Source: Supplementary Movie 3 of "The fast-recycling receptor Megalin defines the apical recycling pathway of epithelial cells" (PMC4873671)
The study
The authors follow the receptor Megalin (LRP-2) in MDCK kidney epithelial cells, using live imaging and mathematical modelling to measure how it moves between the plasma membrane and different endosomes.

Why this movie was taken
It is one of a set in which internalized Megalin is compared with a different endosome marker in each movie. Subconfluent MDCK cells were co-transfected with mMeg-HA (a shortened, HA-tagged Megalin with the full cytoplasmic tail) and Rab11-mCherry, a marker of recycling endosomes. Surface mMeg-HA was bound at 4 °C by a SeTau-647-tagged anti-HA antibody, then the cells were shifted to 37 °C and filmed. There is no drug or mutant. Single panel, 2D spinning-disc confocal section. The colour key is not given; from the frames, red is probably the anti-HA antibody (labelled Megalin) and green probably Rab11-mCherry, so overlap looks yellow. The printed clock runs from 00.00 to 42:48, presumably min:s, over 43 frames (about 1 min apart). The scale bar has no printed value; it is 10 µm in the matching figure.

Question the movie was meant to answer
Does the surface-labelled Megalin overlap with the Rab11 marker during filming, and if so when and where?

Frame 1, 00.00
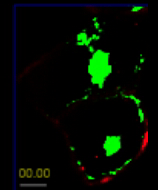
Megalin is an endocytic receptor that epithelial cells use to take up many ligands. From other work, its cytoplasmic tail recruits adaptors for clathrin-mediated uptake. The receptor passes quickly through early endosomes, drops its cargo as the lumen acidifies, and mostly returns to the surface through a slower, Rab11-associated recycling route [PMC9668066]. Here the antibody tags only the mMeg-HA that was at the surface in the cold, when endocytosis is blocked. Warming to 37 °C releases this cohort, and the test is whether it reaches the Rab11 compartment, and when.

At clock zero, the cohort still lies at the plasma membrane: the antibody (assuming the probable channel assignment) outlines the cell edges faintly, with brighter patches on the lower cell's outer margin. The outlines are faint because the section passes below most of the labelled receptor; a companion volume recording of the same two cells shows a dense sheet over their upper surfaces. A small antibody spot inside the lower cell could be an early endosome or stray signal. Rab11-mCherry marks one large, compact mass deep in each of two cells, beside the antibody-free area that is probably the nucleus and so probably the pericentrosomal recycling compartment, plus smaller clusters and beaded endosomes just beneath the membrane. The central masses show no antibody, so bright Rab11 is not leaking into the antibody channel. Near the lower cell's edge, Rab11 endosomes lie mostly just inside the antibody patches, so the two are close neighbours without clear overlap.

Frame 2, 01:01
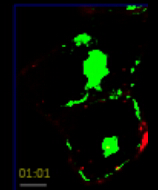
The labelled Megalin is starting to leave the surface: antibody that mostly traced the cell edges now also appears as separate puncta just inside the lower cell's bright outer patch, along the border between the two cells and in the upper cell's cytoplasm. This fits clathrin-coated pits delivering receptor to early endosomes, which takes about a minute in other cells, although much of the cohort is still at the membrane.

The first overlap candidates appear in the lower cell: one spot on a Rab11 endosome beneath its lower margin and a small one within the central Rab11 mass. The central spot could be the interior spot seen earlier, carried inward along microtubules, but one-minute gaps do not let me trace it, and a vesicle above or below the mass could look the same.

Rab11 endosomes are remodelling too. Beads near the cell-cell border now form a nearly continuous tubule reaching toward the upper cell's mass, probably by extension or fusion, or by moving into the section. It carries no visible antibody.

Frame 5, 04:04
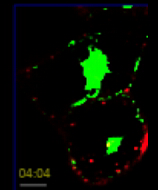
Endocytosis is now well under way: labelled Megalin is gathering into more and brighter puncta, probably early endosomes that fuse and concentrate receptor. They line the lower cell's margin and a few lie deeper, mostly without Rab11, while the bright outer patch persists, so uptake is far from complete.

A minority may already have reached Rab11 membranes. The lower cell's central mass holds antibody at every time point since 01:01, briefly as two spots and now as a brighter one at its edge. That persistence makes a chance crossing less likely, although one section cannot show a shared membrane. Small overlaps near that cell's lower margin come and go, which could be brief contact or sorting. The upper cell's mass still shows no clear antibody.

Rab11 membranes keep remodelling: the border tubule joins the upper mass, separates, then nearly reconnects through a loop, while the cluster on the mass's far side thins into fragments. The upper mass grows by about 40% in area as Rab11 outside the masses falls by more than half, so some peripheral membrane may be merging into it. The companion volume recording of these cells shows peripheral Rab11 thinning at all depths, so movement out of the section is not enough to explain the loss; dispersal, or bleaching of faint endosomes, could add to it.

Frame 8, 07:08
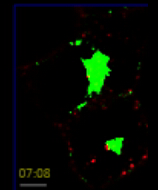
Labelled Megalin keeps shifting from the surface into endosomes, and some now contacts Rab11 membranes in both cells. The lower cell's outer patch breaks into puncta by 05:05 and 06:06, as expected if endocytosis consumes it, then nearly disappears by 07:08. The companion volume recording also shows this cell's labelled surface shrinking over the same minute while both Rab11 masses stay at the same depth, so a focus change is not needed. Uptake probably contributes, but the patch sits at the border of the recorded area, so sideways movement could remove part of it abruptly.

The upper cell's Rab11 mass gains its first clear antibody spot, at its edge at 06:06 and again at 07:08. Weaker specks appear inside it from 05:05 and are plainest at 06:06, so edge contact does not clearly come before interior overlap. In the lower mass, antibody is less persistent than it first seemed: the edge spot is lost at 06:06, and the one at 07:08 lies mostly outside Rab11, with only a thin overlap. This could be an early endosome docking to hand over receptor, or a vesicle passing by.

Most puncta still lack Rab11, including a bright one deep in the lower cell that has barely moved, probably an early endosome.

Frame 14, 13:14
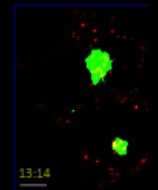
Internalized Megalin is now building up in the pericentrosomal Rab11 region of both cells, the strongest evidence so far that the surface cohort reaches recycling endosomes. In the upper mass, overlap goes from an edge spot with faint interior hints at 07:08 to several interior spots by 09:10–10:11, then stays multiple through 13:14. The lower mass overlaps at every time point from 08:09, shifting in position and ending with several spots. This recurrence in both cells makes passing vesicles an unlikely sole explanation.

Early endosomes probably move inward on microtubules and deliver receptor, although edge and interior spots appear together and no single punctum can be followed from one to the other. The signal stays in discrete spots, so Megalin may occupy subdomains, or unfused endosomes may crowd among Rab11 membranes below resolution. Many puncta elsewhere still lack Rab11, so sorting continues.

The upper mass loses its long extensions and rounds up, while peripheral Rab11 almost vanishes by 13:14. The companion volume recording shows the same loss through the whole depth and a smaller mass in each cell, so this is not a focus change. The membranes may be retracting into the compartment, or the marker may be bleaching so that thin structures fade below visibility. Interior overlap began while the extensions were still present, so their loss did not start it.

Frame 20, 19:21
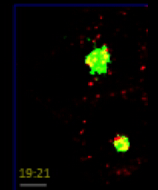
Labelled Megalin is now accumulating in the pericentrosomal Rab11 region faster than it leaves: antibody signal there roughly doubles in both cells between 13:14 and 19:21. Coverage rises furthest in the smaller, lower compartment. Its overlap grows from separate spots at 13:14 to most of the Rab11 mass from 17:19 onward, as expected if early endosomes keep delivering receptor and slow recycling holds it there. That broad overlap weakens the idea that only a few unfused endosomes crowd among Rab11 membranes, although one section cannot prove a shared membrane. Antibody without visible Rab11 sits against this mass at 16:18, 18:20 and 19:21, perhaps endosomes awaiting transfer or a Rab11-poor sorting domain.

The upper cell's mass is covered more gradually, even though its Rab11 area falls by about a fifth: its shifting spots persist, and a larger overlap patch appears at its margin only at 19:21. Puncta repeatedly abut it from 16:18. Tiny doubly labelled spots beside it at 17:19 and 19:21 could be carriers, but their direction is unknown. Many Rab11-negative puncta remain in both cells, including a short row along the lower cell's outer margin that shows at 16:18 and 18:20 and fades between. The cohort is still spread across compartments, and return to the surface is not yet shown.

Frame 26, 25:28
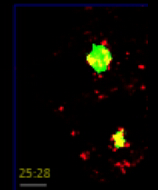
The lower cell's recycling compartment now carries labelled Megalin across nearly all its visible area, so delivery and retention probably still outpace exit. Overlap first spreads through a mass of fairly steady size, almost filling its centre by 22:25. By 24:27 the Rab11 mass itself shrinks, so later overlap overstates new delivery. The companion volume recording shows only a slight loss over these minutes, so turning or tilting within the section probably explains much of it. Bleaching alone is unlikely in this interval, since the upper mass keeps its area. More Rab11-negative antibody borders the shrinking mass, fitting docked endosomes, but also Megalin-bearing membrane whose Rab11 has dropped below visibility.

The upper mass also keeps gaining antibody, by about a third since 19:21, but the pattern changes little: broad overlap recurs near opposite margins while much of it stays Megalin-poor, so the two cells are covered to different extents.

Labelled Megalin also brightens along the lower cell's outer margin, where it had flickered before: an arc without clear Rab11 strengthens from 20:23 to 23:26 and breaks into clumps by 25:28. Recycled receptor could produce this, but surface or peripheral endosomes drifting into the section would look the same; no carriers are traceable from the central mass.

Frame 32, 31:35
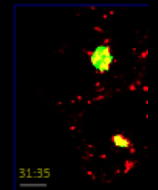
Labelled Megalin now covers the upper cell's recycling compartment more evenly, narrowing the difference between the two cells. Its separate overlap patches become a broad network, and the previously Megalin-poor lower pole gains clear overlap only at 31:35. Most of this gain in coverage comes with a shrinking target: the Rab11 area in the section falls by about a fifth while antibody in this region rises by only about a tenth. Delivery may continue slowly, but tightening or turning of the compartment could account for much of the change. At 29:33 the mass extends a Rab11 point carrying antibody, gone a minute later; it could be a tubule receiving or exporting receptor.

The lower compartment stops shrinking and, from 28:32, stays compact and almost wholly overlapped, so continuing dispersal looks less likely.

Rab11-negative puncta meanwhile become more numerous in both cells, including along their shared border, and the lower cell's marginal clump persists. Since the surface was labelled beforehand, ongoing recycling and re-endocytosis could repopulate peripheral endosomes while the centre stays loaded. A focus shift could also reveal them, and no puncta can be traced outward, so exit remains unproven.

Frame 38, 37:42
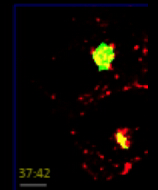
Labelled Megalin in the upper cell's recycling compartment now appears near a steady state, with delivery and exit probably closer to balance. Overlap stays broad, but its pattern keeps rearranging: it surrounds a Megalin-poor centre at 32:36, largely fills the interior by 34:39–35:40, then returns to a patchy network. The lower pole's gain at 31:35 is temporary, since it is Megalin-poor again from 35:40. Turning or remodelling membranes could explain this without net transport.

Rab11-negative puncta keep abutting the upper mass, and its Rab11 points at 32:36–33:37 and 36:41 carry antibody at or beside their tips. These contacts fit exchange in either direction.

The lower compartment remains almost wholly overlapped, but its Rab11 narrows to a strip by 37:42 while adjacent antibody without visible Rab11 expands. Total antibody in this region still rises by about a quarter, so receptor is being added or retained around the Rab11 core and is not simply leaving. It may be sorting into Rab11-poor membrane, or docked endosomes may be accumulating; a tilt within the section is also possible. Peripheral puncta and the marginal clump persist, consistent with continued cycling, but exit remains unproven.

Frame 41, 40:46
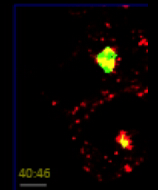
Labelled Megalin in the upper cell's recycling compartment still looks close to balance, while its pattern changes from minute to minute. At 38:43 antibody puncta sit in a notch on the Rab11 mass's side away from the probable nucleus, facing the cell's other puncta. A minute later the notch is closed and strong overlap occupies that region, as expected if docked endosomes merged with Rab11 membrane, but by 40:46 overlap recedes again to a broad central block beside a Megalin-poor band and lower pole. Antibody in this region hardly changes overall, and the companion volume recording shows steady overlap while the mass moves sideways. Turning and remodelling therefore explain these swings better than a burst of delivery.

In the lower cell, Rab11 contracts to a small core, about half its previous area, while antibody persists around it. The companion volume shows a smaller loss of Rab11, by about a quarter, so the section exaggerates the contraction, but the halo of antibody is real and not a sign of the whole compartment leaving focus. Receptor may remain in membranes losing Rab11, or in endosomes packed around them. Peripheral puncta and the marginal clump persist without traceable outward carriers.

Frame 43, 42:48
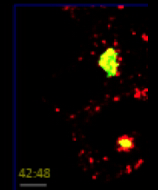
Labelled Megalin ends the movie spread through most of the recycling compartment in both cells, while the rest of the cohort still occupies Rab11-negative endosomes and, in the companion volume recording, a dense layer over the upper cell that lies above this section. In the upper cell, the Megalin-poor band breaks up by 41:47 and overlap reaches part of the lower pole, leaving only narrow poor channels and a tip at 42:48. Antibody puncta again sit between short Rab11 points on the side away from the probable nucleus, where the earlier notch closed, so this may be a recurrent exchange site, though direction remains unclear.

The lower cell's Rab11 core broadens partway again, fully overlapped and ringed by antibody. That partial reversal argues against membranes steadily losing Rab11; tilt or remodelling, with endosomes packed around a recycling core, fits better. The ring is also present in the companion volume, so it is not made by the section alone.

The marginal clump splits into elongated pieces. Overall, overlap starts with sparse contacts, becomes recurrent pericentrosomally by about 8–10 minutes and broad from about 17, earlier in the lower cell. Return to the surface is never directly shown.

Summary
Megalin carries ligands into epithelial cells and, from other work, mostly returns to the surface through early and slow Rab11-associated recycling endosomes [PMC9668066]. Here, warming releases a surface cohort tagged in the cold. At 00.00 labelled Megalin lies at cell edges in this section, and in a companion volume recording of the same cells mostly on the upper surface, while Rab11-mCherry marks a large, probably pericentrosomal recycling compartment in each cell and beads beneath the membrane. By 01:01–04:04 the cohort enters puncta, probably early endosomes, mostly without Rab11. At 06:06–07:08 Megalin spots touch the upper Rab11 mass's edge, with weaker specks inside, and by 07:08 the lower mass's edge. Overlap becomes recurrent at about 8–10 minutes, then covers most of the lower cell's mass from 17:19. The upper cell's mass is covered later and patchily, but is largely overlapped by 42:48. Antibody in both compartments roughly doubles between 13:14 and 19:21, so delivery outpaces exit then; the upper one later levels off. Shrinking Rab11 area inflates apparent loading in both cells. Rab11-negative puncta persist throughout, consistent with sorting, recycling and re-endocytosis, but no return to the surface is traced.

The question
Yes: surface-labelled Megalin comes to overlap with Rab11, mainly in the pericentrosomal mass of both cells. The central masses show no visible antibody at 00.00, sparse edge and interior spots by 06:06–07:08, broad overlap in the lower cell and patches in the upper at 19:21, and extensive overlap in both at 37:42 and 42:48. Peripheral overlaps are sparse and brief. The early spot in the lower mass from 01:01 is real signal, but its membership of Rab11 membrane is uncertain.

The movie answers clearly that overlap develops, and roughly when and where, in these two cells. The companion volume supports late overlap through the depth of both masses; its early overlap near the top is the surface layer seen in projection. Whether Megalin enters Rab11 membranes is only partly answered: saturated display and limited resolution leave crowded neighbouring endosomes possible. Exit is not resolved, and the antibody layer above the upper cell persists in the volume, as receptor never internalized, returned, or held just beneath the surface.

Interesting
First, Rab11 beads beneath the membrane disappear and the central masses shrink, with the beads nearly gone by 13:14. The companion volume shows this at all depths, so focus drift is not the cause. Rewarming may restore microtubules and draw these endosomes inward. Bleaching could mimic it, although the upper mass's footprint in the volume levels off after about 20 minutes, and a TfR-GFP recording in the same set fades early and then partly recovers, which bleaching alone would not give. Confidence is low to moderate. Imaging with less light, without cold treatment, or with nocodazole would test it.

Second, Megalin without visible Rab11 surrounds the lower cell's core at 37:42 and 42:48, while total antibody there stays high as Rab11 area falls. This could be a Rab11-poor sorting domain or docked endosomes. I am fairly sure of the pattern but not of its cause. Super-resolution or correlative electron microscopy with early-endosome and Rab4 markers would distinguish them.

Third, the smaller compartment is covered sooner and more completely, although antibody roughly doubles in both over the same minutes and the larger one holds more in total. The difference may therefore reflect capacity more than delivery rate; Rab11 expression or receptor supply could also matter. Confidence is low with two cells. Tracking many cells against Rab11 level and volume would test this, and monovalent Fab labelling would check whether antibody crosslinking promotes retention.

